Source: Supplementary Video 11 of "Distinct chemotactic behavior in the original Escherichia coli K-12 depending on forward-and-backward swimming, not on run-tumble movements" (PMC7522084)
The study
The authors compare swimming, flagellar filament shape and motor rotation in the original K-12 strain ATCC10798 and the derivative W3110. The two differ at residue 87 of the filament protein FliC (lysine in ATCC10798, asparagine in W3110), and the authors test what this residue does.

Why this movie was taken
To view rotating filaments in engineered strains. Left: SHU102, ATCC10798 with its chromosomal fliC replaced by wild-type fliC. Middle: HCB1336 (fliC deleted) carrying pYS10, a plasmid with wild-type fliC. Right: HCB1336 carrying pSHU61, the same plasmid with fliC(N87K). Live cells are attached to coated glass, labelled with biotin and Cy3-streptavidin, and imaged by TIRF microscopy, which lights only label close to the glass (white is Cy3 signal). TIRF recordings in the paper are at 2.5 ms intervals. The printed clock runs from 0.0 to 1.0, apparently seconds. Scale bar stated as 2 µm.

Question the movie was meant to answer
What do the filaments of each strain look like as they rotate, and does their shape or motion change over time?

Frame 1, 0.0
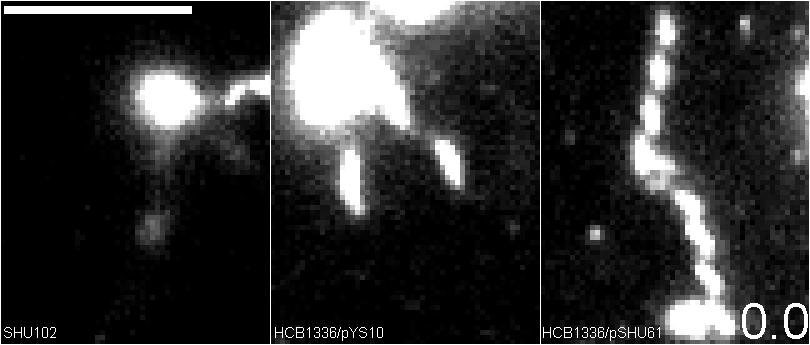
Each E. coli cell drives several flagella. A membrane rotary motor, powered by ion flow, turns a hook and a helical filament built from thousands of FliC subunits. Filaments are known to switch between helical forms (normal, semicoiled, curly, straight) as subunits and protofilaments change packing under torque, and counterclockwise rotation of normal left-handed helices pushes the cell forward. The name N87K implies that wild-type fliC here encodes asparagine, so the first two strains test that residue from the chromosome and a plasmid, and the third tests lysine. Because TIRF lights only filament close to the glass, a helix appears as one short segment per turn, and rotation should make the segments travel along its axis.

The large bright bodies are probably labelled cells. The SHU102 cell has a faint spot below it, perhaps a filament grazing the lit layer, and a brighter piece beside it. HCB1336/pYS10 shows two separate slanted segments, either successive turns of one helix or two filaments. The N87K chain is closely beaded, with turns roughly half as far apart, and bends at a small ring-like body that might be a cell seen end-on. By the stated bar these spacings fall below known pitches. At the camera scale of the study's other TIRF movies the bar would be nearer 5 µm, and N87K's repeat would be about 1.1 µm, typical of curly or semicoiled forms. Rotation cannot be judged from one frame.

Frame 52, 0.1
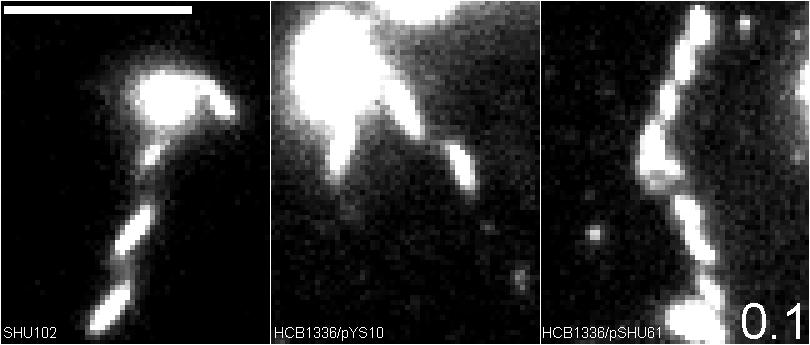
In all three strains motors are turning filaments attached to the cell, and their helical waves can be followed because the clock puts successive frames 2.5 ms apart. The SHU102 filament below the cell has come close to the glass and shows a row of slanted segments that travel outward at about 110 turns per second. HCB1336/pYS10 has two separate filaments, also sending waves outward, near 70 turns per second in the outer one and 85 in the inner. Both strains' turns are spaced alike and slant like the left-handed normal filament in another recording of this study, so chromosomal and plasmid wild-type FliC build similar helices. Outward waves on left-handed helices mean counterclockwise rotation. SHU102's neighbouring filament sweeps around and changes curvature, by swinging or by starting a polymorphic switch.

The N87K beads slant the opposite way from wild type and repeat about half as far apart, so this helix is probably right-handed and curly. The two arms turn at different rates: beads approach the bend at about 145 turns per second in the upper arm and 85 in the lower. One filament has one rotation rate, so these are two filaments meeting at the ring-like body, which is probably their cell.

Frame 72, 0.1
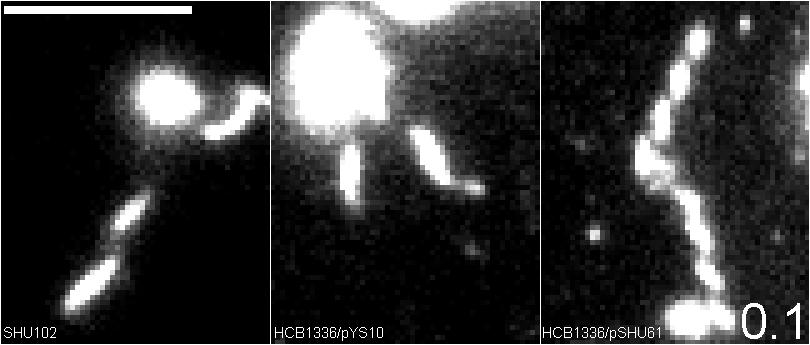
The flagella keep rotating without any lasting change of helical form over this interval. The lower SHU102 filament still carries slanted segments at an unchanged spacing, which travel outward at about 110 turns per second while new ones emerge near the cell. Its helix therefore survives the motor's torque and the drag near glass. The neighbouring filament comes and goes beside the cell, then stays near the glass as a wavy curve. A filament swinging its axis could do this, so I cannot call it a polymorphic switch.

HCB1336/pYS10 shows its two filaments turning out of step: the outer one returns to a similar phase while the inner one's segment sits elsewhere. They are not bundled, and each probably follows its own motor.

The N87K filaments keep their short repeat as beads move toward the bend in both arms, still faster in the upper. The ring-like body at the bend stays fixed, and the lower filament runs on past the edge of the bright body at its far end, so that body is probably a bystander. Waves that approach their own cell on right-handed helices would mean counterclockwise rotation.

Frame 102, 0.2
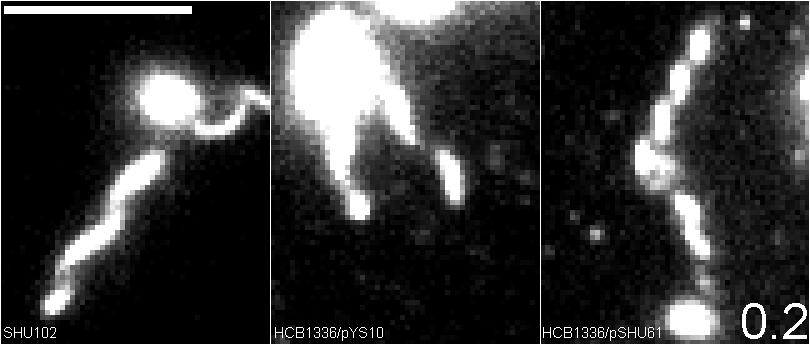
All three strains keep rotating their filaments without a lasting change of helical form. The SHU102 filament below the cell now lies closer to the glass: its separate segments merge into an almost continuous wave, with a third piece at the far end. Spacing barely changes and its waves still travel outward at about 110 turns per second, so the helix has probably tilted or been drawn toward the surface, exposing more of each turn to TIRF, rather than switched form. The neighbouring filament still sweeps in and out of the lit layer.

In HCB1336/pYS10, the inner filament fades, then reappears as a wave running from the cell to a far spot. The outer filament turns steadily at about 70–75 turns per second, and its waves keep running to the tip.

In N87K, the two filaments continue at about 150 turns per second above the bend and 85 below it, both sending beads toward the ring-like body. Different rates on either side fit two motors on one cell rather than one kinked filament. The lower filament's dips in brightness are probably changes in height above the glass.

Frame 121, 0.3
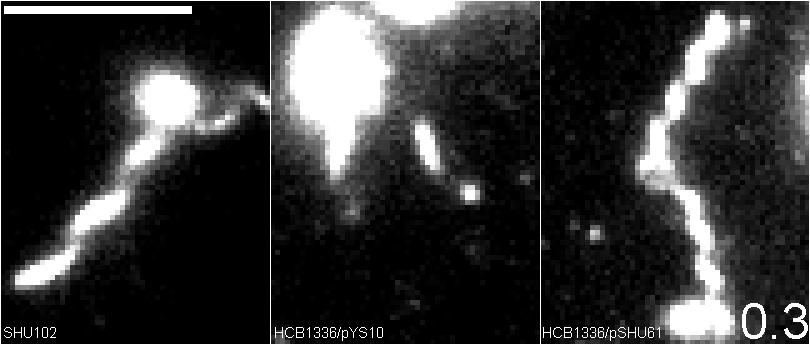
All three strains keep rotating their filaments without a clear switch of helical form. SHU102's lower filament pivots about its cell end, its far end swinging sideways while its segments keep their slant and spacing. This suggests the flexible hook lets the axis swing while the helix survives. Its neighbour fades and returns, as before.

Successive phases still show waves travelling away from the cell, at about 110–115 turns per second in SHU102 and 75 in the outer HCB1336/pYS10 filament. Outward waves on left-handed helices fit counterclockwise rotation, which pushes a cell forward. SHU102's motor turns about half as fast again as that HCB1336/pYS10 motor, perhaps because their filaments differ in length or distance from the glass.

In N87K, the lower filament brightens and runs continuously from the bend toward the bright body, still finely beaded. Its beads move toward the ring-like body at about 90 turns per second while the upper filament's approach it at about 140, so an apparently unbroken line there still consists of two independently driven helices.

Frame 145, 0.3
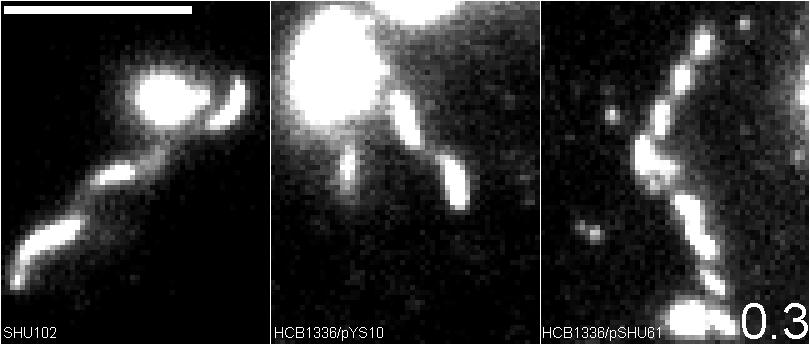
The SHU102 neighbour filament reorganises over this interval, while the other filaments keep rotating in their existing forms. It goes from a loose wave reaching away from the cell, through a ring-like loop, to a short arc beside the cell that persists while the lower filament changes phase. A helix swinging up on its hook would be seen nearly end-on and look like this, with only the turn nearest the glass lit. A switch to a tightly coiled form could look similar, so polymorphism remains possible but unproven.

The lower SHU102 filament keeps its slant, spacing and outward waves, but its motor slows from about 115 to roughly 40–60 turns per second as the axis swings; more drag near the glass or a torque change could do this. The outer HCB1336/pYS10 filament holds about 75 turns per second, outward.

Both N87K filaments keep their short repeat and send beads toward the ring-like body, at about 147 and 75 turns per second, so their shape is stable under rotation.

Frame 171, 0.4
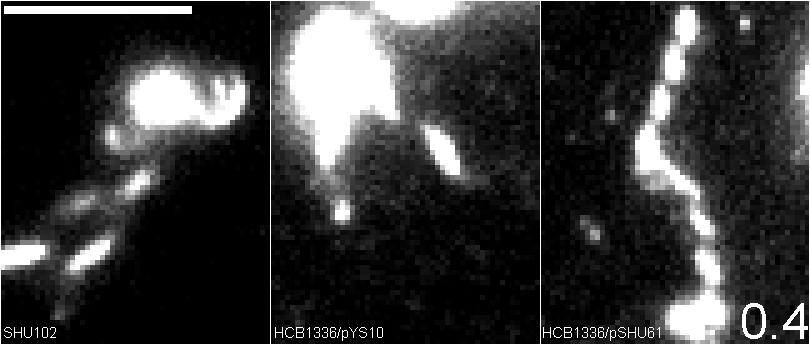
SHU102 now shows that at least two filaments share the space below the cell. A second row of slanted segments appears beside the first, faint at first, then brightening as it probably settles closer to the glass. Its waves travel outward at about 90 turns per second. The first row returns to about 115 turns per second, then almost stops for some 15 ms near the end while the second keeps turning, so each follows its own motor. Both rows swing on their hooks but keep normal-like turns. In the last frame a small ring-like piece also appears beside the cell.

The compact SHU102 filament beside the cell does not reopen into its former wave. It goes from a single arc to closely nested arcs. This strengthens the case for a tightly coiled form, although an end-on helix or overlapping filaments remain possible.

Both HCB1336/pYS10 filaments keep sending waves outward. The N87K filaments keep their short repeat while the upper one dips out of the lit layer and returns; their beads still converge on the ring-like body at different rates.

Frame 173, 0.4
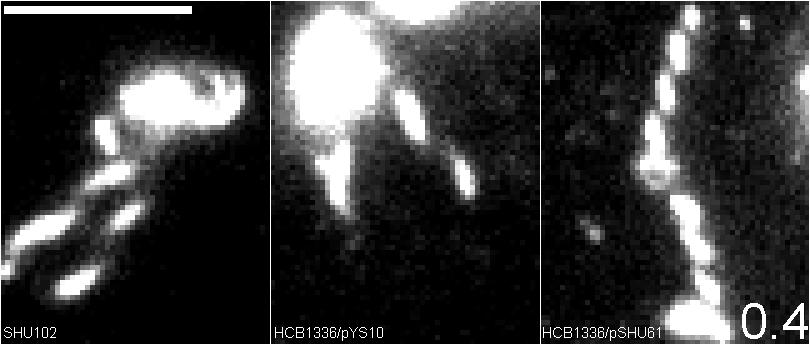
The motors in both wild-type FliC strains are sending helical waves away from the cell. In SHU102, segments in both rows below the cell move outward in small successive steps while new lit pieces emerge at the cell end, and the outer HCB1336/pYS10 filament does the same. Each step is about a fifth to a quarter of a turn in 2.5 ms, roughly 70–110 turns per second. Outward waves fit counterclockwise rotation of left-handed normal helices. The two SHU102 rows advance together, so they cannot be told apart by speed over so short a time.

The SHU102 cell also shows a new filament piece beside its body at the base of the first row. It goes from a ring to a U and then a short rod slanting against the normal-like turns, so it is probably a third filament, perhaps in another helical form.

The compact SHU102 filament keeps its nested arcs. The N87K beads keep their short repeat and move toward the ring-like body from both sides, by about a third of a repeat per step above it and a fifth below it.

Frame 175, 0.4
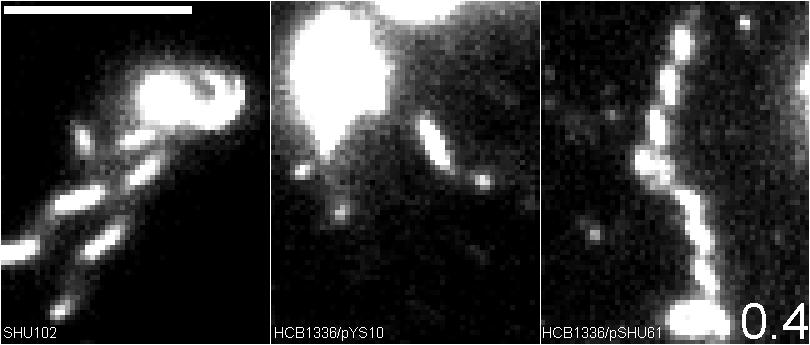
The motors in both wild-type FliC strains keep driving waves outward. In SHU102, new lit turns emerge beside the cell in both rows, so two normal-like helices can be traced to neighbouring sites on one cell. Over two steps the first row advances about half a turn and the second a little under half, or 85–105 turns per second.

The oppositely slanted SHU102 piece separates from the first row, shifts outward and dims while both rows continue beside it, which supports a third filament rather than part of either row. The nested arcs barely change, so the compact filament may be stalled or held.

In HCB1336/pYS10, the outer filament's outermost segment shrinks to a dot, as does the inner one's, probably as each wave runs off the free tip. A small spot separates beside the inner filament without showing turns, so it may be a passing fragment.

In N87K, the gap below the ring-like body closes, so it was transient. Beads continue toward the body in both filaments, at about 150 turns per second above it and 65 below.

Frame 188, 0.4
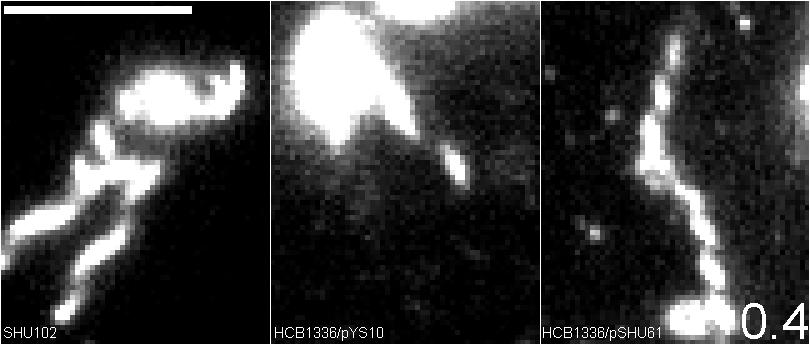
The SHU102 cell brings more of a third, oppositely slanted filament into the lit layer near the base of its first row. A small piece beside the cell grows into V- and Y-shaped crossings that finally bridge both rows. Its lit pieces lie about half the normal repeat apart and move outward at about 50–60 turns per second, a different spacing and speed from the rows it crosses, so it is a separate helix. Its slant makes it right-handed by comparison with the normal rows, and outward waves on such a helix mean that its motor is turning clockwise while its neighbours still turn counterclockwise.

The second row turns steadily at about 90 turns per second. The first row nearly stops for about 15 ms early on, then resumes more slowly, so the motors are not locked together. Contact with the crossing filament could cause the pause. SHU102's compact arcs open slightly into a hook, so that filament is not simply stuck.

The outer HCB1336/pYS10 filament rotates unchanged, while the inner one ends fainter, probably farther from the glass. Both N87K filaments keep their short repeat and converging waves.

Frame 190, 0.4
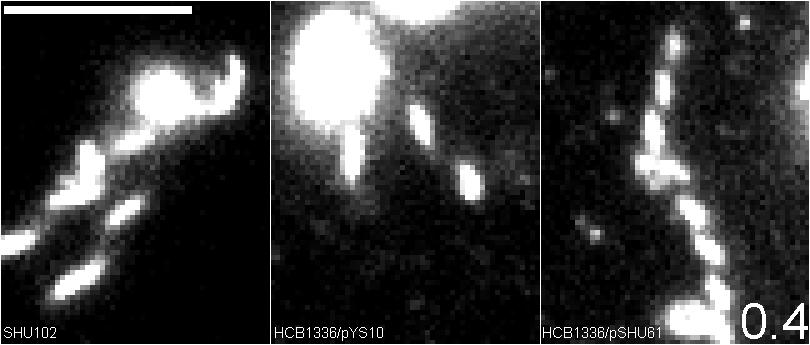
The motors of both SHU102 rows and of HCB1336/pYS10 keep sending waves outward. In SHU102 the bridge between the two rows breaks, so it was a brief overlap in the lit layer and not a lasting bundle. Both rows advance about a fifth of a turn per step on average, and a fresh turn emerges beside the cell at the base of the first row, so that motor no longer appears slowed.

The crossing SHU102 piece moves outward and overlaps the first row's next turn. It keeps its own slant and close spacing, so a third, short-pitch filament lying across the row explains it better than the upper half of a normal turn, which TIRF would hardly light.

The inner HCB1336/pYS10 filament brightens again as a turn emerges from the cell, so its earlier fading was temporary. The N87K filaments keep their short repeat, and their beads step toward the ring-like body by about two-fifths of a repeat above it and a quarter below.

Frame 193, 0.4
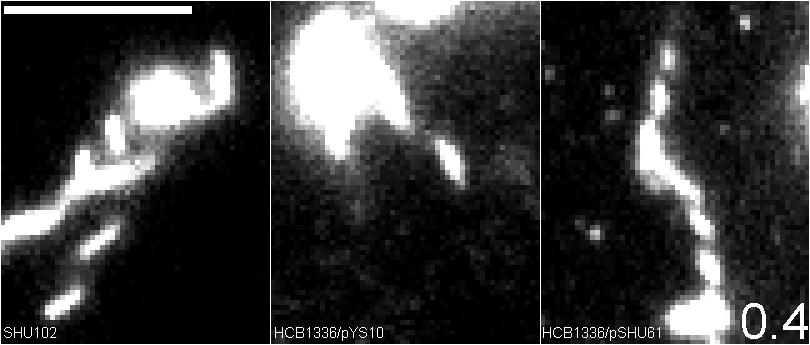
The motors in both wild-type FliC strains keep driving waves outward. SHU102's first row advances more than half a turn and its second row slightly less than half, so the second motor turns at about 60 per second, slower than the first for the moment.

SHU102's third filament still lies across the base of the first row. A second piece with the opposing slant appears nearer the cell, about half a normal repeat away, as expected when a short-pitch helix brings its next turn into the lit layer while the first row's turns pass at their own pace.

In HCB1336/pYS10, both filaments release a new turn from the cell together while their outermost lit segments vanish, probably at the tips. Their phases coincide for now.

The upper N87K filament speeds up slightly, its beads moving about 0.4 of a repeat per step toward the ring-like body, or 170 turns per second, against about 80 below. Its slim, tight helix probably meets less drag than a normal one, but a higher motor torque would give the same result.

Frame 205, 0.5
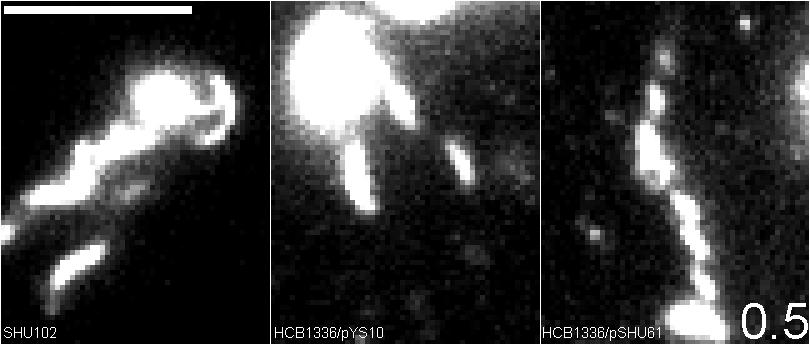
The motors of the wild-type FliC strains keep driving waves outward at unequal speeds. The clock's 2.5 ms per frame makes this interval 30 ms. The outer HCB1336/pYS10 filament completes a little over two turns, about 75 per second, and ends near its starting phase. The inner one ends about a third of a turn away from its starting phase, so the two motors drift apart and their earlier match was coincidence.

SHU102's second row advances a little over two turns. It starts near 100 per second but falls to about half that by the end, while the first row continues near 90. The third, oppositely slanted filament keeps bringing short-pitch turns outward across the first row at its own slower pace. The compact filament tightens against the cell, then reopens into nested arcs, so it is mobile but still coiled or end-on.

N87K beads approach the ring-like body at about 170 turns per second above it and 85 below. If that body is their cell, these inward waves fit counterclockwise rotation of right-handed helices, which would pull the cell rather than push it.

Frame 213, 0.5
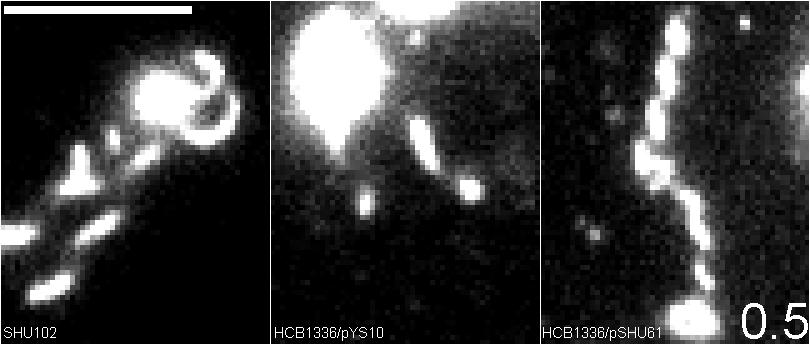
One SHU102 motor stops counterclockwise rotation while its neighbour continues. The first row's outward waves cease, its lit turns hold nearly still for several steps, and in the last step they begin to shift toward the cell. A motor about to reverse would behave this way, although a brief stall is possible. The second row keeps sending waves outward at about 70–80 turns per second, and the third, short-pitch filament also continues outward across the stalled row, its piece nearer the cell fading and returning as turns pass. The compact filament opens into two hooked arcs without regaining a normal wave.

Both HCB1336/pYS10 filaments send waves outward and return together to a similar phase.

The lower N87K filament also slows almost to a stop while the upper one continues at about 175 turns per second toward the ring-like body. Two parts of one rigid helix could not do this, so separate motors drive them. The far end of the upper filament brightens and shows more beads at the same short repeat, probably by settling toward the glass.

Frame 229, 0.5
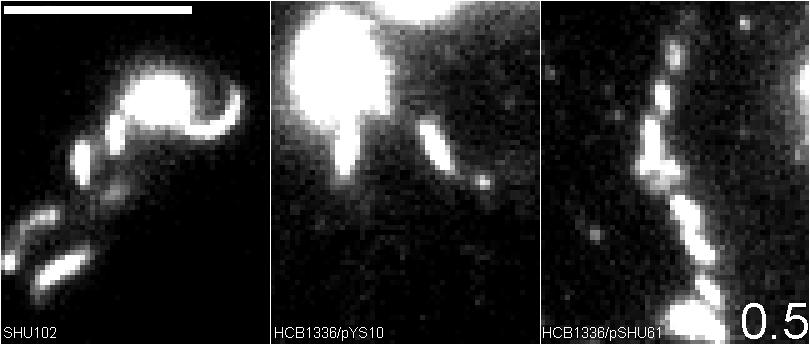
Both normal-like SHU102 filaments reverse during this interval, the first row leading the second by about 20 ms. The first row's turns now travel toward the cell at roughly 70–90 turns per second, then stall and dim. The second row continues outward, halts for several milliseconds, and then its turns also move toward the cell. Both rows still have left-handed, widely spaced turns, so inward waves mean that their motors have switched to clockwise while the filaments have not yet changed form. In other E. coli work, clockwise motors are recognised by curly or semicoiled filaments (PMC3917375), so a change of form would be expected to follow.

The steep, oppositely slanted pieces near the cell, about half the normal repeat apart, belong to the third filament. Their waves still go outward at about 60 turns per second with brief pauses, so this right-handed helix is already being driven clockwise. The compact filament loosens to one open arc that then holds.

Both HCB1336/pYS10 filaments rotate unchanged. The N87K filaments keep their short repeat and converging waves as the upper one's end dims, probably leaving the lit layer.

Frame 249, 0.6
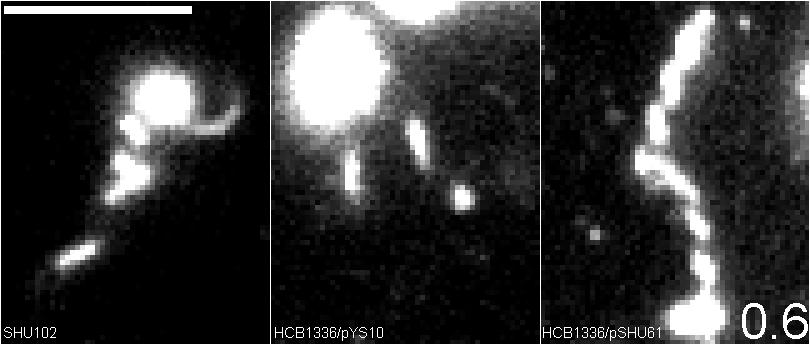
SHU102's second filament keeps turning clockwise without yet changing form. Its wide, normal-like turns move toward the cell at about 70 turns per second, dim and slow, then brighten again with their former slant and spacing. Reversed torque has therefore acted on a left-handed helix for tens of milliseconds. The first row's last normal-like turns fade early and do not return, so I cannot tell whether that filament switched form or lifted from the glass.

The third filament remains beside the cell as two or three closely spaced pieces with the opposing slant. Their waves go outward and the row swings toward the second filament. It was already short-pitched before either row reversed, so it does not show the first row's conversion. The compact filament holds one open arc throughout and dims only at the end, suggesting its rotation is stalled or slow.

Both HCB1336/pYS10 filaments keep rotating, and the outer axis swings slightly toward the inner one on its flexible hook. The upper N87K filament ends brighter and more continuous, probably lying flatter against the glass, with its repeat and converging waves unchanged.

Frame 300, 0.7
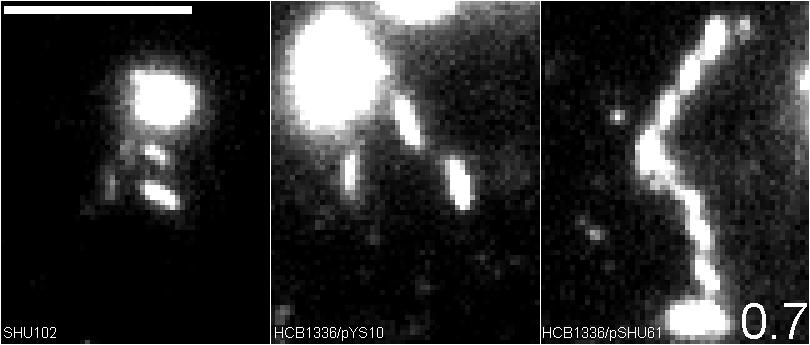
The reversed second SHU102 filament now appears to change form. Its last normal-like outer turn dims and disappears, and wide loops take its place close to the cell. Another recording in this study, described as a switch to the semicoiled form, shows the same order: inward waves, loops, then close, oppositely slanted turns. After a brief overlap, two short-pitch rows lie side by side. One probably comes from the third filament, already short-pitched, and the other from this conversion, but I cannot follow their identities through the overlap.

The right row's waves travel outward at about 45–60 turns per second. Its slant is now right-handed, so its motor is turning clockwise. The left row fades at the end, while the compact arc leaves and a piece swings around the cell.

The HCB1336/pYS10 filaments keep rotating as normal-like helices. The N87K filaments keep their bend and a repeat close to that of the changed SHU102 rows, but their segments lie nearer the axis than the right row's, more like a curly than a semicoiled helix. Lysine may therefore make a short-pitch, right-handed form the resting shape, whereas wild-type FliC reaches such forms under clockwise torque.

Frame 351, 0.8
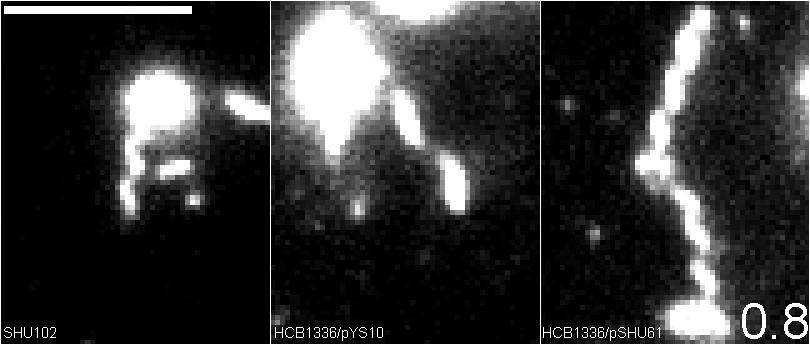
The two short-pitch SHU102 rows keep their form for roughly another 0.1 s, so this is a held state and not a brief distortion. Both send waves outward, about 60 turns per second in the right row and 115 in the left once it brightens again. Outward waves on right-handed turns mean sustained clockwise rotation. The right row's segments lie steeply across its axis, as in a semicoiled helix, while the left row's lie closer to it, as in a curly one. The slimmer helix should meet less drag, which may explain its faster rotation.

A filament also comes into the lit layer on the other side of the SHU102 cell, first as a faint haze and then as one bright slanted piece that repeatedly travels toward the cell. It may be the formerly compact filament or another flagellum; a single piece gives no pitch.

Both HCB1336/pYS10 filaments keep rotating without switching. In N87K the upper filament gradually swings about the ring-like body while the lower stays put, and late in the interval the lower one slows to a near halt while the upper turns on. Each probably has its own flexible hook and motor on that body.

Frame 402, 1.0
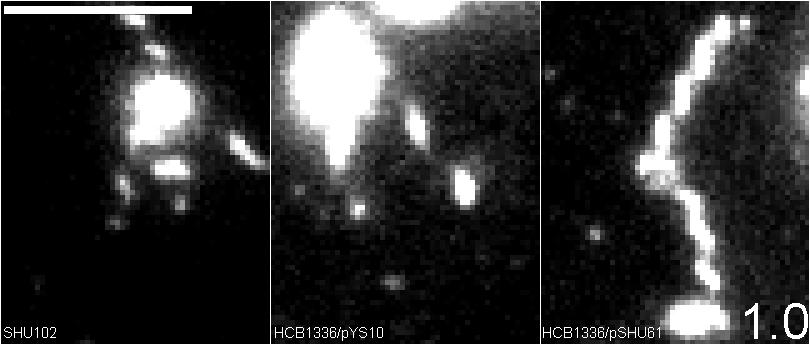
SHU102 ends the movie with two filaments still in the short-pitch form, now held for over 0.2 s. The rows beneath the cell swing together, overlap, then separate again with turns still about half the normal repeat apart, so neither flexing at the hook nor crowding returns them to normal. Their waves still run outward, at about 55–60 and 115 turns per second, so both motors remain clockwise. The left row dims only at the end, probably by lifting from the glass.

On the opposite side of the cell, another filament settles into the lit layer, apparently with similarly close turns that move little. The slanted piece beside the cell is visible at the same time, so this SHU102 cell probably carries at least four flagella, with two and probably three short-pitched. In other work, shared CheY-P fluctuations make a cell's flagella switch together (PMC3917375), which could explain several reversals within tenths of a second.

HCB1336/pYS10 still shows widely spaced turns and outward waves. The upper N87K filament pauses for about 10 ms, and its beads then crawl toward the ring-like body, confirming the direction that fast rotation made harder to read. Both filaments keep their short repeat, consistent with lysine favouring this form without any switch during the movie.

